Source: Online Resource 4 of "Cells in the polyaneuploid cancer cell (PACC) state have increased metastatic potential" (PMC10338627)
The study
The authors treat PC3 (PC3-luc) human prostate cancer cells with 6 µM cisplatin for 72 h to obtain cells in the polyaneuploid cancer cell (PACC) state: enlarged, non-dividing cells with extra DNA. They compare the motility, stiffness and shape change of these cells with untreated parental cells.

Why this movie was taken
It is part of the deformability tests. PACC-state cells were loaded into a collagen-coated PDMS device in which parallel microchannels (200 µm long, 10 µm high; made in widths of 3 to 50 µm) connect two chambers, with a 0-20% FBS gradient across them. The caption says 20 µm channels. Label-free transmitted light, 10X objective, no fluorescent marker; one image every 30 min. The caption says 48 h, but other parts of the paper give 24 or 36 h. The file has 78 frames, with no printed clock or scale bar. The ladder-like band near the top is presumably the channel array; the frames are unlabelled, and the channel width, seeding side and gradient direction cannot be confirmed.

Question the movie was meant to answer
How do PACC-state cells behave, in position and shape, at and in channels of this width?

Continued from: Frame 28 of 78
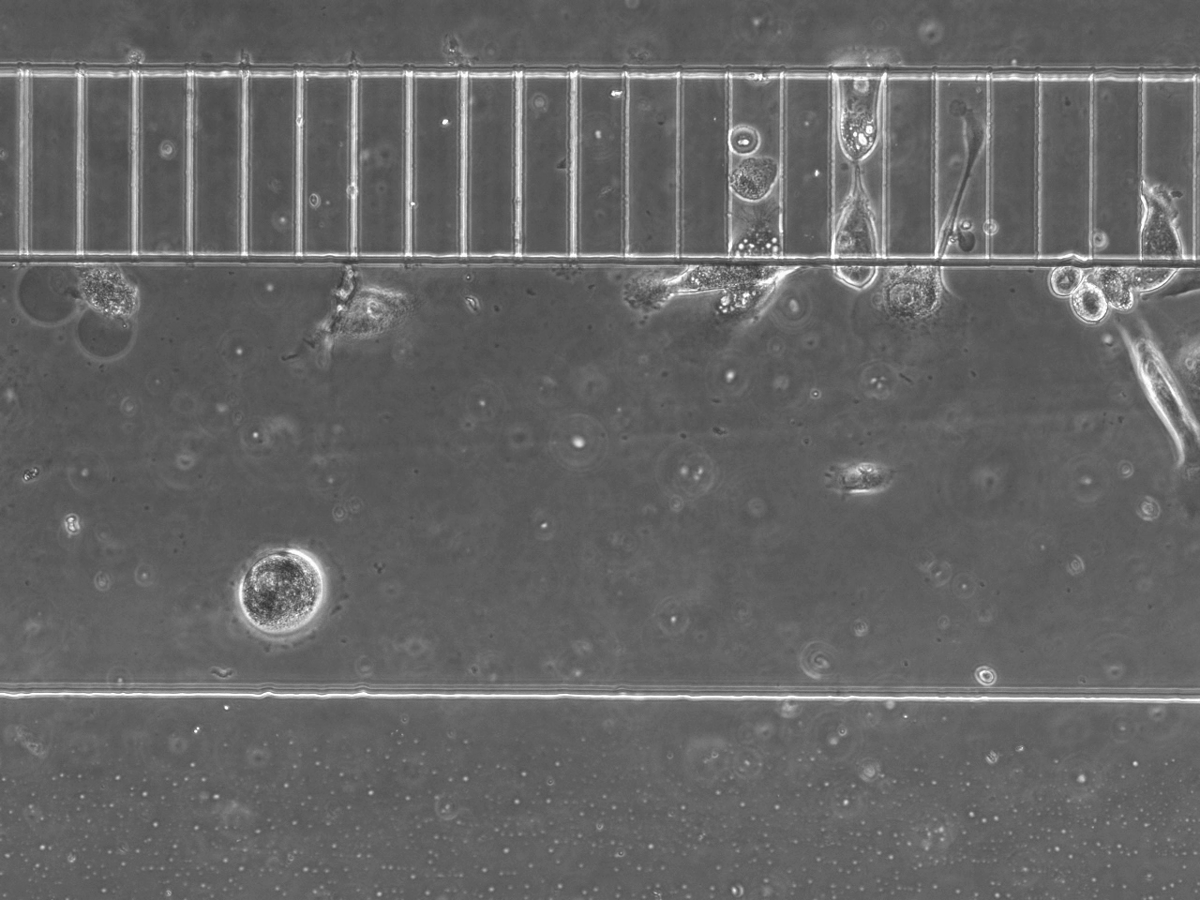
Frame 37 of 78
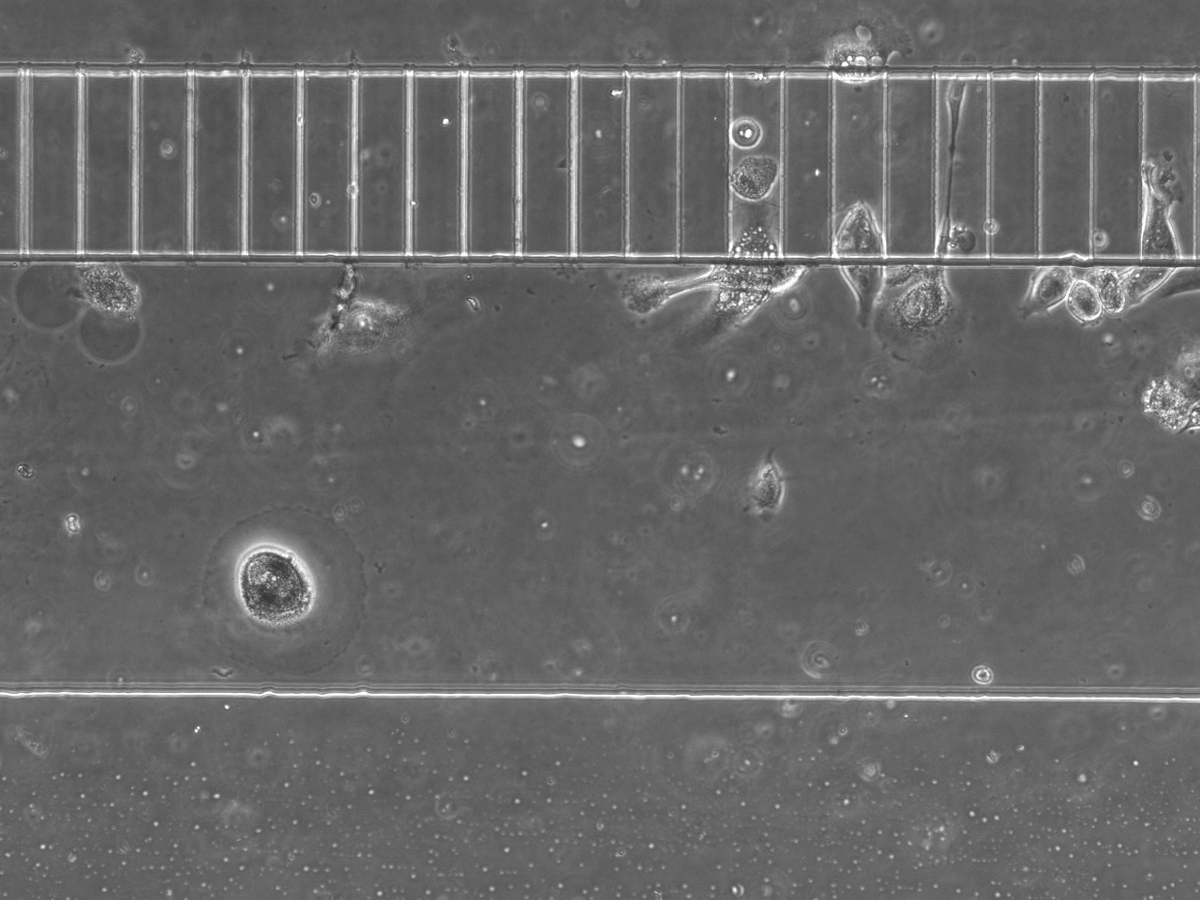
The PACC-state cell that led through the lane has almost completed its crossing, about 13 h after its first clear entry. Its link to the second mass parts within the first hour. Its droplet-rich body then advances into the opposite chamber, leaving only its rear edge at the exit. The second mass keeps its own pointed front and later extends a tail into the chamber, where a dark, nucleolus-like spot appears. With its earlier life as a separate round cell at the mouth, this strongly favours a follower cell over a torn-off fragment.

The neighbour's process nearly reaches the far end, but its body stays behind and spreads a broad lamella into the chamber. That opposing adhesion may help hold it back.

The largest free cell was probably slow to attach rather than inert: a thin, scalloped sheet, roughly 170 µm across by the assumed scale, now surrounds its smaller central body. Near the right-hand cluster, a long cell disappears within half an hour and a knobby, blebbed mass appears in its place, probably the same cell after abrupt retraction, possibly injury. The isolated cell crawls about 100 µm along the array, then reorients.

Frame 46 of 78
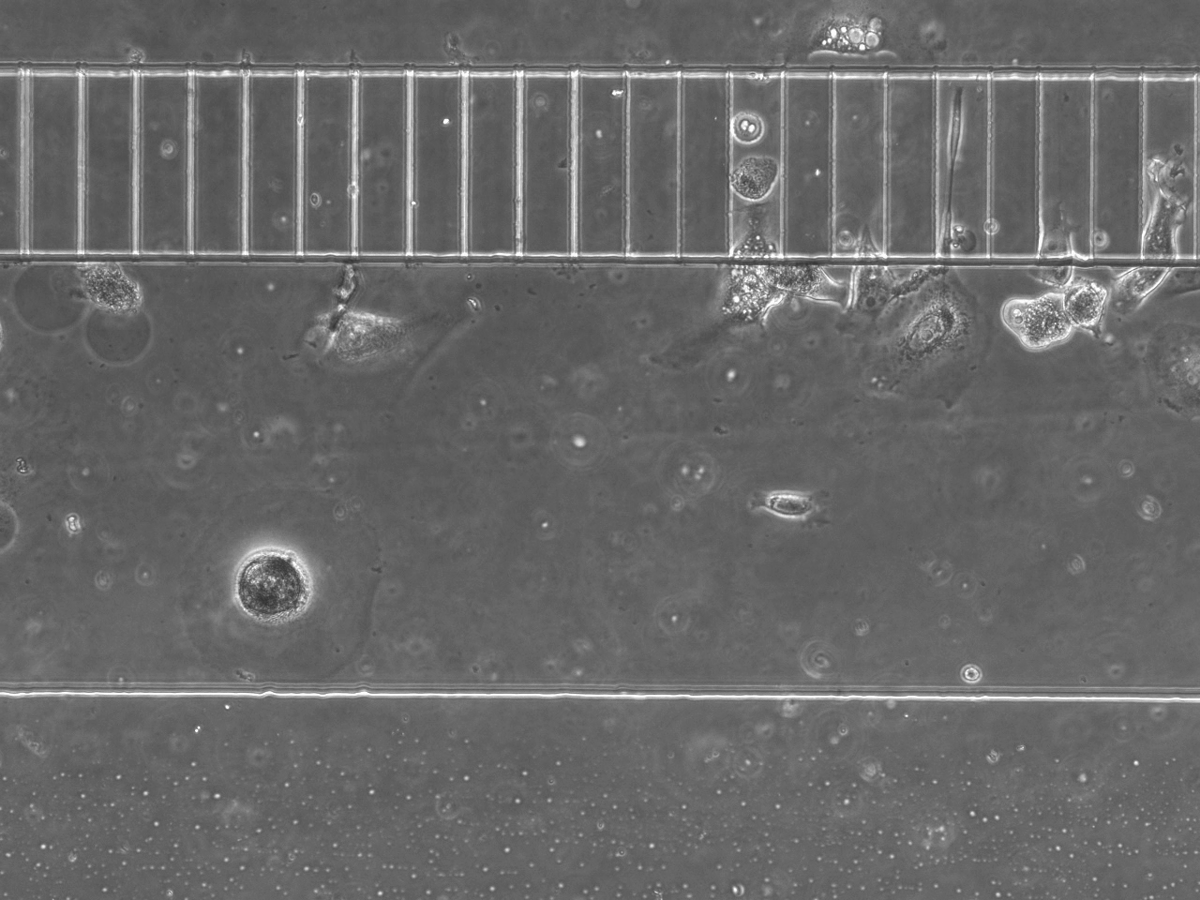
The leading PACC-state cell completes its crossing: its rear clears the lane exit within about 2 h, roughly 15 h after first entry. It then lingers beside the exit, its broad fan mostly withdrawn and a thin rim facing back toward the array, so crossing does not launch sustained directional migration.

The follower instead pulls its pointed front back to the mouth, leaving thin strands, probably as adhesions fail or contraction wins. As it flattens, a pale nucleus-like area with a dark spot shows in its chamber part, as expected of a whole cell. The neighbour's process still spans most of its lane, while its body spreads further into the chamber. In the right-hand cluster, a cell starts a new entry: arms reach about 50 µm along both walls by the assumed scale, and a similar nucleus-like body already lies just inside the mouth.

The knobby mass consolidates its small blebs into larger ones, then shifts about 150 µm to the cluster in half an hour. That is too fast for its earlier crawling neighbours, so it is probably detached and drifting; death remains unproven. The isolated cell flattens and rounds, then reverses: after about 20.5 h it gains 25–30 µm, largely back the way it came.

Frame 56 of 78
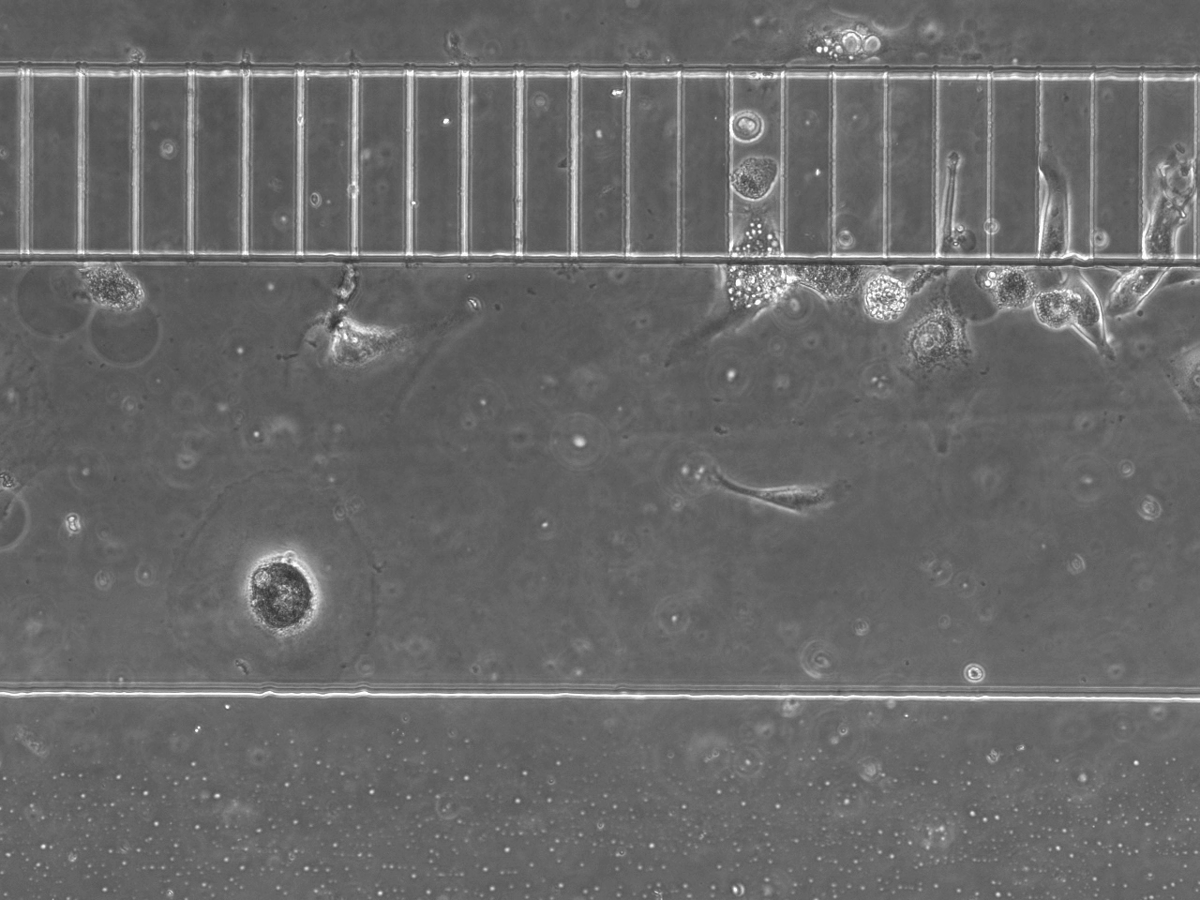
Channel entry in these PACC-state cells proves reversible. The neighbour's long process loses about 35 µm in the first hour by the assumed scale, then retracts slowly to about 115 µm and ends in a club. Its body never follows and draws in its broad lamella, leaving a thin chamber-side tail. Failing tip adhesions or rising actomyosin tension would fit.

The newer entrant makes the opposite choice: one arm outpaces the other along a wall until the front reaches about 115 µm, and the body follows. A dark, nucleolus-like spot in its pale nucleus-like area moves from just inside the mouth to about 45 µm in, so in this wide channel the nucleus probably enters too. Wall grip again seems to guide protrusion.

The follower pulls its last strands from the lane mouth, rounds up within half an hour and is densely blebbed half an hour later. The drifted mass, now lodged beside the right-hand cluster, inflates a large, clear bleb like the earlier dying cell's. Both suggest injury or death, which remains unproven.

The crossed cell stays beside its exit while its droplets and vacuoles rearrange. The isolated cell stretches to about 150 µm without much net movement.

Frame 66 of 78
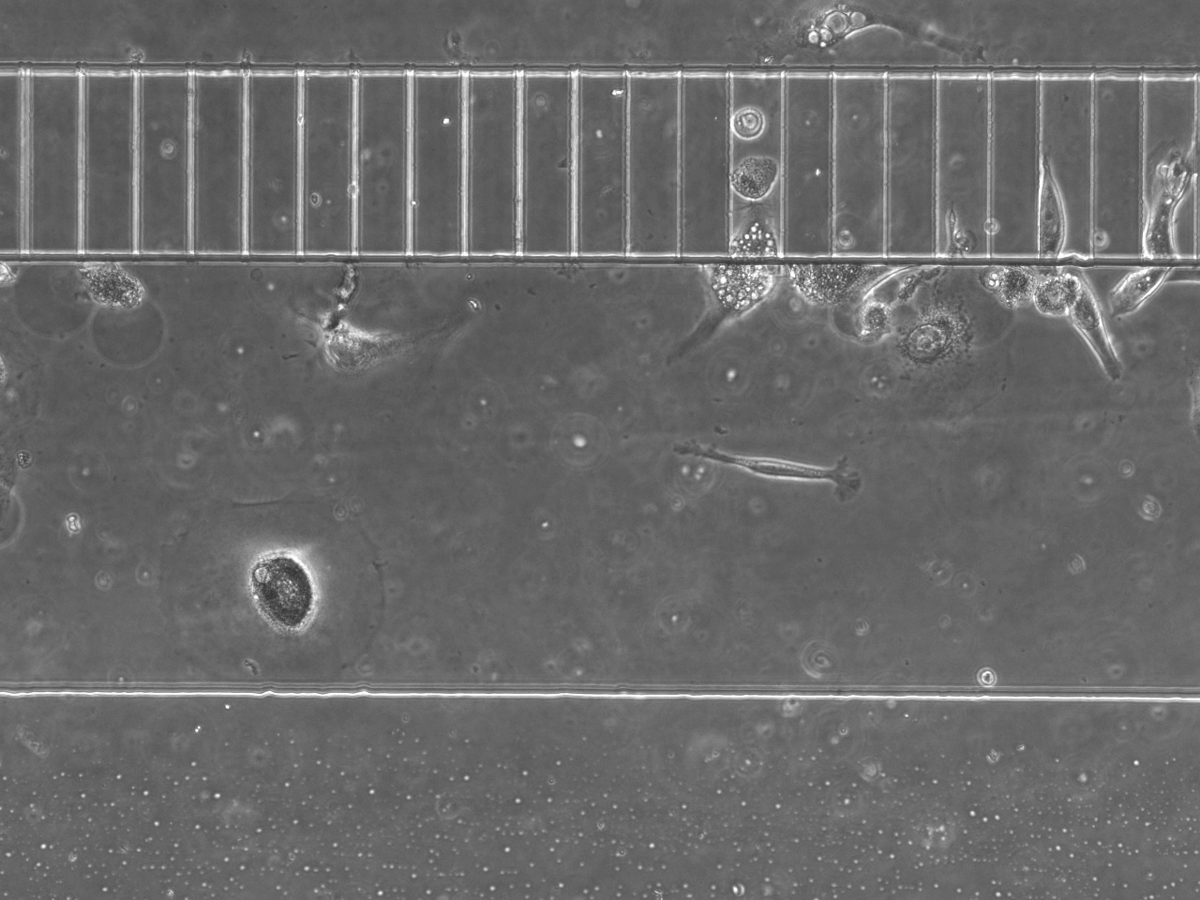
Lane entry is failing more often than it succeeds in these PACC-state cells. The newer entrant first broadens its front, then sends a spike along one wall to about 150 µm by the assumed scale, but the spike is back near 115 µm by the end. The cell behind it tapers, and its nucleus-like area stays about 40 µm inside the lane without advancing, so the protrusion probably lost its grip before contraction could haul the body further. The neighbour's process thins slowly, then collapses to about 60 µm, mostly in the last 1.5 h.

The densely blebbed sphere next to it throws off a large bleb, then loses its bright, packed surface within about an hour. The shrunken body and clear balloons left behind strengthen the case for death, probably by membrane failure.

The cell that crossed is still active: it moves slightly away from the exit and extends a thin sheet roughly 120 µm along the array. A smooth, clear, arched area opens between its body and the array, perhaps a rear edge bowing between adhesions or a bleb. The isolated cell stretches to about 190 µm, with a fan at one end and a ragged tip at the other. Opposing adhesions may explain its small net movement.

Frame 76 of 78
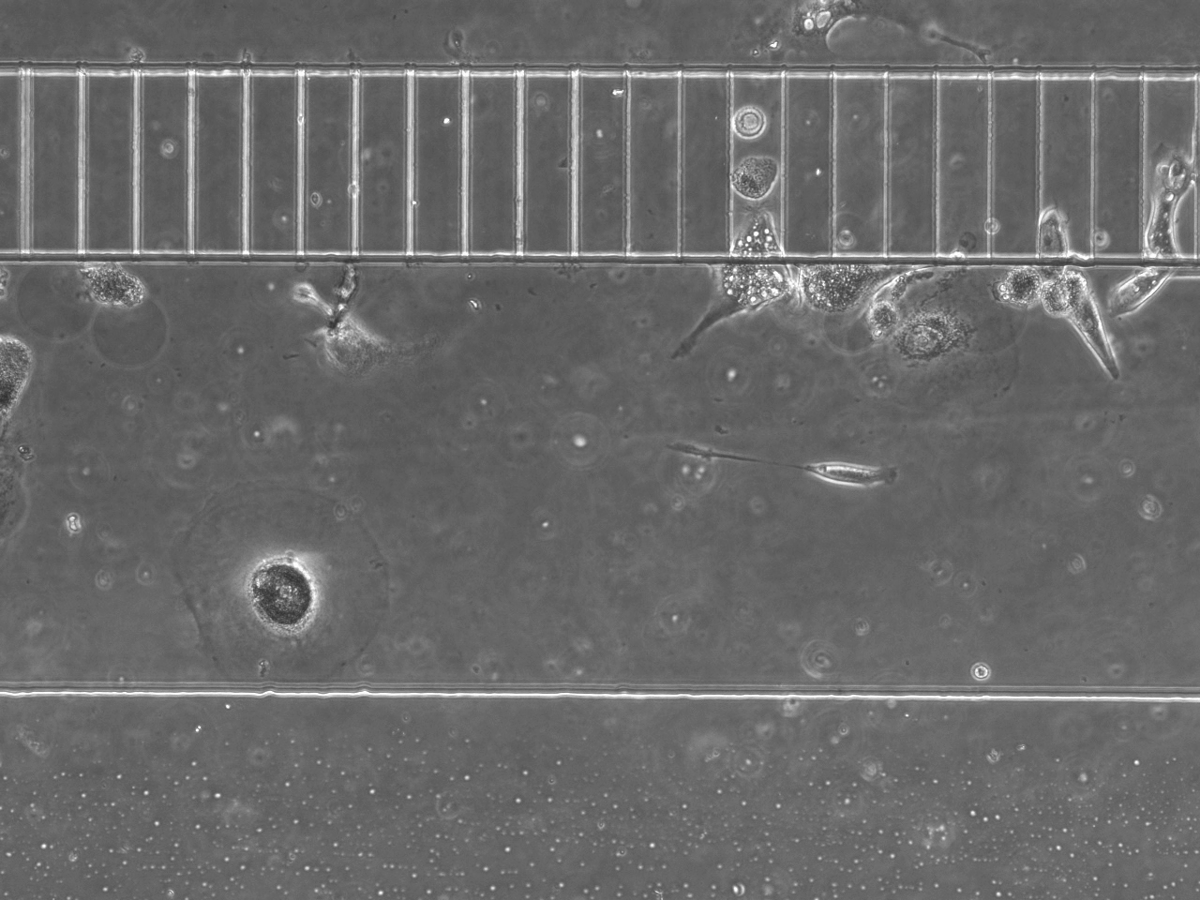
Retraction now dominates in the lanes: both PACC-state cells probing them lose ground, and no new crossing begins. By the assumed scale, the newer entrant's spike falls from about 110 to 75 µm within the first hour, then its blunted front settles near 55 µm. Its nucleus-like area first holds, then slides back from about 40 to 15 µm inside the mouth, so the body is withdrawing too. The neighbour's process, whose body never entered, leaves its lane entirely within about 2.5 h. Fast recoil followed by slow settling suggests tip adhesions let go under actomyosin tension.

The isolated cell shows the opposite balance. Its bright body slides about 75 µm toward its fan, continuing back the way it first came, while the rear stays fixed and is drawn into a thin tail. Its front now holds while the rear still resists, so the earlier stalemate between opposing adhesions is giving way.

The smooth, clear area beside the crossed cell enlarges and rounds between its vacuolated body and far tip; a bleb or a bowed, thin sheet would both fit. The deeper bodies in the first occupied lane remain stationary.

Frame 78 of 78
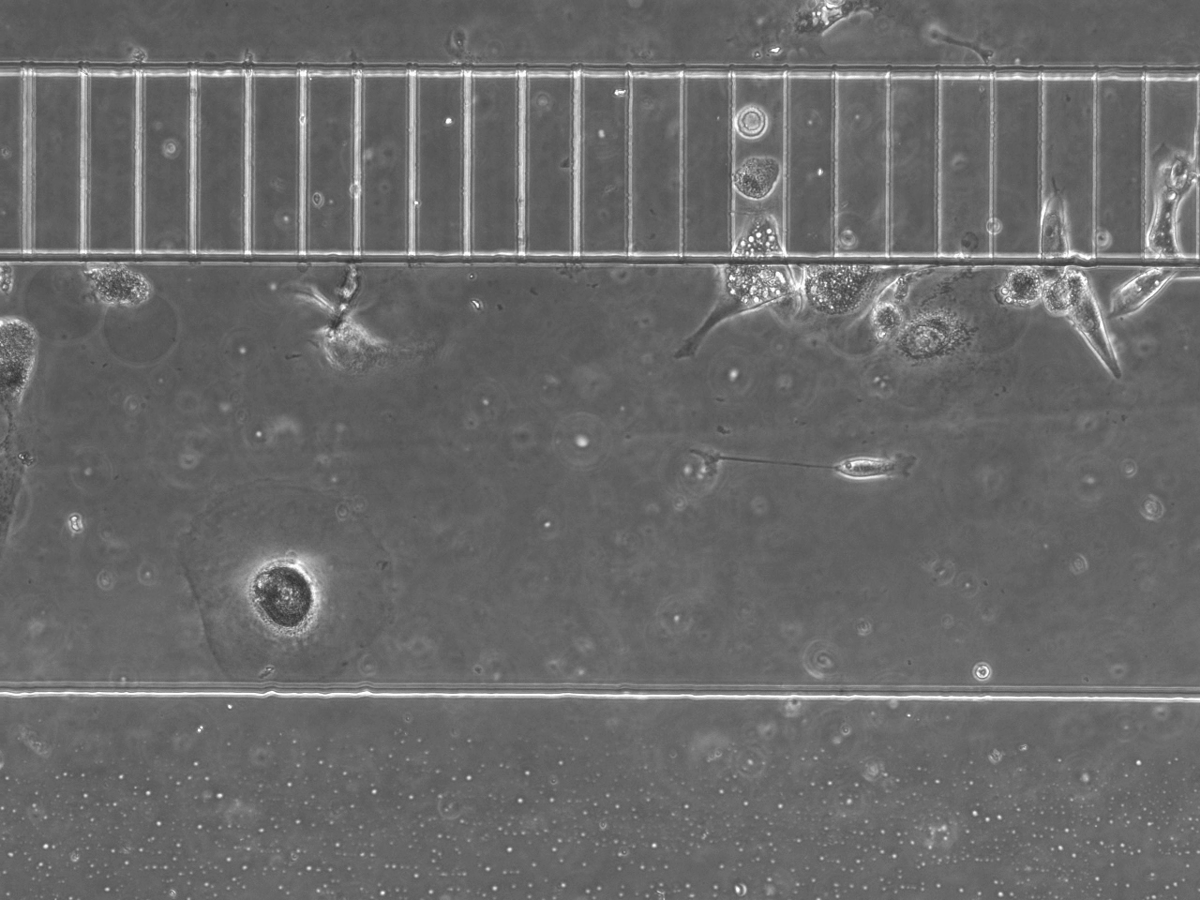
Probing continues to the end, so the recent retraction was a pause rather than a final withdrawal. The newer entrant holds its blunt front near 55 µm for half an hour, then narrows and drives a thin, forked spike to about 85 µm by the assumed scale. Actin protrusion has probably restarted, and its nucleus-like area shifts a further 10 µm or so into the lane, so the body begins to follow.

The isolated cell's body and ragged front move about 15–20 µm further. Its tail straightens, and the rear end slips forward by a similar amount, so the rear adhesions are probably starting to fail under tension.

The clear area beside the crossed cell keeps its size for half an hour, then part of its outline fades as the vacuolated body shifts away from the array and a remnant stays near the exit. Shrinkage is not established, and either a bleb or a bowed sheet would still fit.

Over the movie, one PACC-state cell clearly crosses, while others probe and retreat. Traversal of lanes about 50 µm wide is thus possible but uncommon here; neither chemotaxis nor a nuclear limit is shown.

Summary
Collagen adhesion, actin protrusion and actomyosin contraction probably drive these PACC-state cells, though none was labelled. Most begin rounded along the array edge. By 3 h some spread and withdraw sheets. At 5 h one cell clearly enters a lane, with arms leading along both walls. Its front and droplet-rich body advance unevenly: the front emerges by 13.5 h, a strand to a second mass parts near 14.5 h, and the rear clears near 20 h.

Other cells probe without following through. A neighbour's process spans most of its lane but leaves it by about 35 h, while its body stays in the chamber. A newer entrant reaches about 150 µm by the assumed scale and brings its nucleus-like area about 45 µm in, then both retreat; it is extending again at 38.5 h. A cell in the last visible lane stays partly inside. Some cells bleb and probably die, from about 6 h, 17.5 h and 25.5 h. The isolated chamber cell crawls mainly along the array, then reverses after about 20.5 h. The 78 frames cover 38.5 h, not 48 h.

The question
The movie answers partly. One PACC-state cell elongates, narrows behind its front and crosses (frames 11–46; exit in 28 and 37). Another extends a long process while its body remains in the chamber, then retracts (28, 56, 66, 76). Others bring part of the body in but stop or slide back (28–78). In position and shape, behaviour is therefore diverse: crossing is possible but uncommon here.

This is not a test of 20 µm channels. Cells enter only alternate spaces, about 50 µm wide if the array is 200 µm long, with walls of similar width between them; the thick lines in the other half are probably channels of a few micrometres, and none visibly takes in a cell. The companion film captioned 10 µm does include channels of about 20 µm by the same scale, and a cell appears to cross one over about 30 h. There are no parental cells in the device, nuclear marker or stiffness readout, and the gradient direction is unconfirmed, so superior deformability, a nuclear limit and chemotaxis cannot be judged.

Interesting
First, fronts advance as arms along the lane walls (frames 11, 46, 56), which could mean that corners favour adhesion. The pattern is clear, but its cause is not. Live actin and vinculin reporters, with collagen omitted from the walls, would test it.

Second, front and body are coupled differently in similar wide lanes. The neighbour's process spans most of its lane while its nucleus-like area stays in the chamber (28, 37, 46), whereas the newer entrant's moves in and out with its front (46, 56, 76). Chamber-side adhesion could be the brake, since the neighbour also spreads a broad lamella outside. This rests on two cells, so confidence is low. Nuclear and adhesion reporters, with local release of the rear, would test it.

Third, the largest free cell stays round for at least 13.5 h, then keeps a broad, nearly symmetrical sheet with little displacement (28, 37, 56, 78), while the smaller isolated cell polarizes, crawls and reverses. Great size might hinder polarization. This rests on two cells, so confidence is low. Tracking many cells with DNA content, area and Rac/Rho reporters would test it.

